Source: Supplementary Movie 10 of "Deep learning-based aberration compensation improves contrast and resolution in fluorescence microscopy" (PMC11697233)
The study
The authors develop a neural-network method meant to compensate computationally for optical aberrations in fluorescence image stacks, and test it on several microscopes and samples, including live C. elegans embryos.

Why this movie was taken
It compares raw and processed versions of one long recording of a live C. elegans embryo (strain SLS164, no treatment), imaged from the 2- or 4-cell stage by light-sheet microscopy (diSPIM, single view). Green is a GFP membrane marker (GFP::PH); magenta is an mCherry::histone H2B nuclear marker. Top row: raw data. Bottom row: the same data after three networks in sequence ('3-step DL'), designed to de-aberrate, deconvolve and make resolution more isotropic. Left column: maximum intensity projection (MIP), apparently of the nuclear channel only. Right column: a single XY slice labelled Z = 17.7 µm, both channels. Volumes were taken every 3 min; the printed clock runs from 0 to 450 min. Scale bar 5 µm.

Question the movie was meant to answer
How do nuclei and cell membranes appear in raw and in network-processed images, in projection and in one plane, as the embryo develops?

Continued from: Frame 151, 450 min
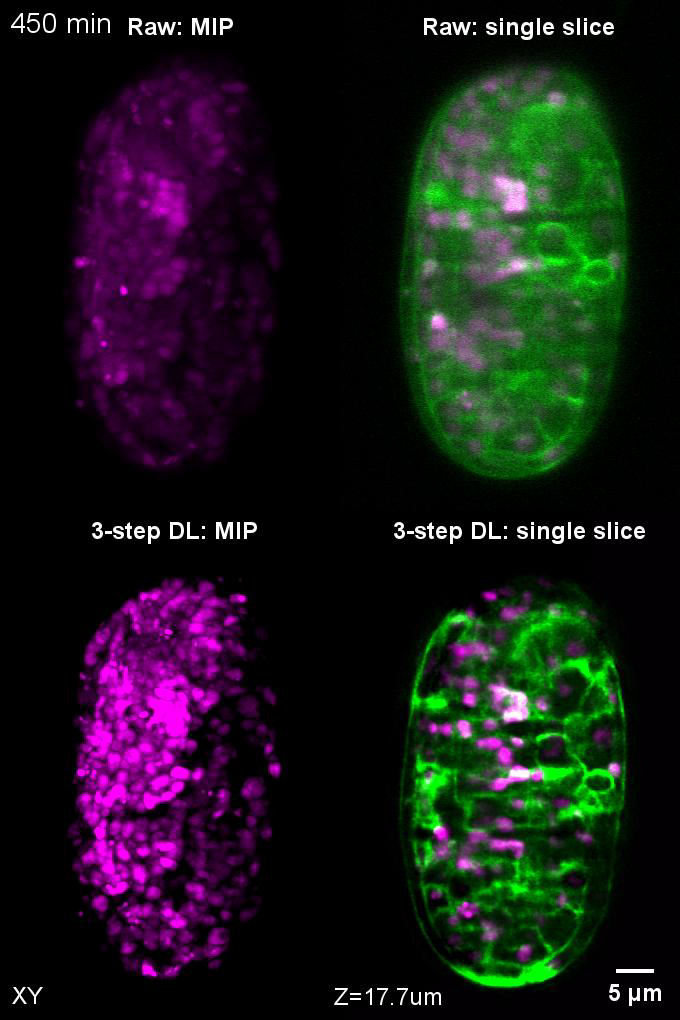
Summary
The *C. elegans* embryo divides a fixed volume into ever smaller cells, then reshapes them into a worm inside its eggshell. AB lineage divisions came at about 9, 21, 37 and 54 min, then slowed: 78, 105, 138, 186 and probably 243 min. P1-derived lineages kept separate schedules: probable MS, E and C divided in turn at 42 to 48 min, two enclosed posterior cells, probably gut precursors Ea and Ep, at 81 to 87 min, and large internal cells, probably their descendants, at 126 to 129 min. Membrane-ringed posterior cells and possible apoptotic bodies appeared later, and division slowed first over the posterior surface. From 300 min a presumed ventral notch deepened, so that by 339 min the body was waisted with a curled tail, and membranes converged on a probable pharyngeal centre. In other work, epidermal contraction drives this elongation. Abrupt posture shifts began at 372 min and grew stronger from about 390 min, probably through muscle twitching. From 426 min the packed, head-like nuclei repeatedly changed ends as the confined body refolded, until 450 min. Lineage and tissue identities are inferred from position and timing.

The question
The movie answers this partly. Nuclei look smooth and blurred in raw projections, and sharper but granular after processing. In the slice, hazy raw membranes become thin outlines around individual cells (0 and 96 min), and crowded cells at 339 min, including the pharyngeal spokes, are much easier to separate. The gain is less reliable elsewhere: at 96 min a cell with faint raw H2B signal becomes dark inside a thick membrane crescent, at 411 min a sharp dark hole has no raw counterpart, and at 429 and 450 min heavy membranes and ladder-like bands mix structure with movement during acquisition. No independent ground truth is shown, and the projection omits membranes, so improved clarity is visible but accuracy is not established.

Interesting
1. AB intervals lengthened from 12 to 17 min to about 24, 27, 33 and nearly 50 min, while the probable gut lineage took about 43 min between its divisions at 83 and 126 min. Slower replication as cells shrink and maternal factors dilute could explain the AB trend. I am confident of the slowing, not its cause. A PCNA reporter with lineage tracing, in normal and *chk-1*-depleted embryos, would show which phase lengthens and whether the checkpoint contributes.

2. The internal polar body's chromatin shrank from 4 to 5 µm² until 54 min to 1 to 2 µm² by about 96 min and a speck by 123 min, while the external one persisted. This matches reports that an engulfed second polar body is broken down to a small, dim fragment in about 90 min (PMC11581207). I am moderately sure, though it was not followed in depth. Phagosome and lysosome markers, and *ced-1* mutants, would test this.

3. Strongly GFP::PH-outlined posterior cells were later joined by rings with little or no H2B (387 and 450 min). They may be primordial germ cells and their anucleate lobes, with retained maternal GFP::PH. Confidence is low to moderate because the body moves through one plane. A germline marker, faster volumes and *nop-1* mutants, in which most germ cells fail to form lobes (PMC9536838), would test this.

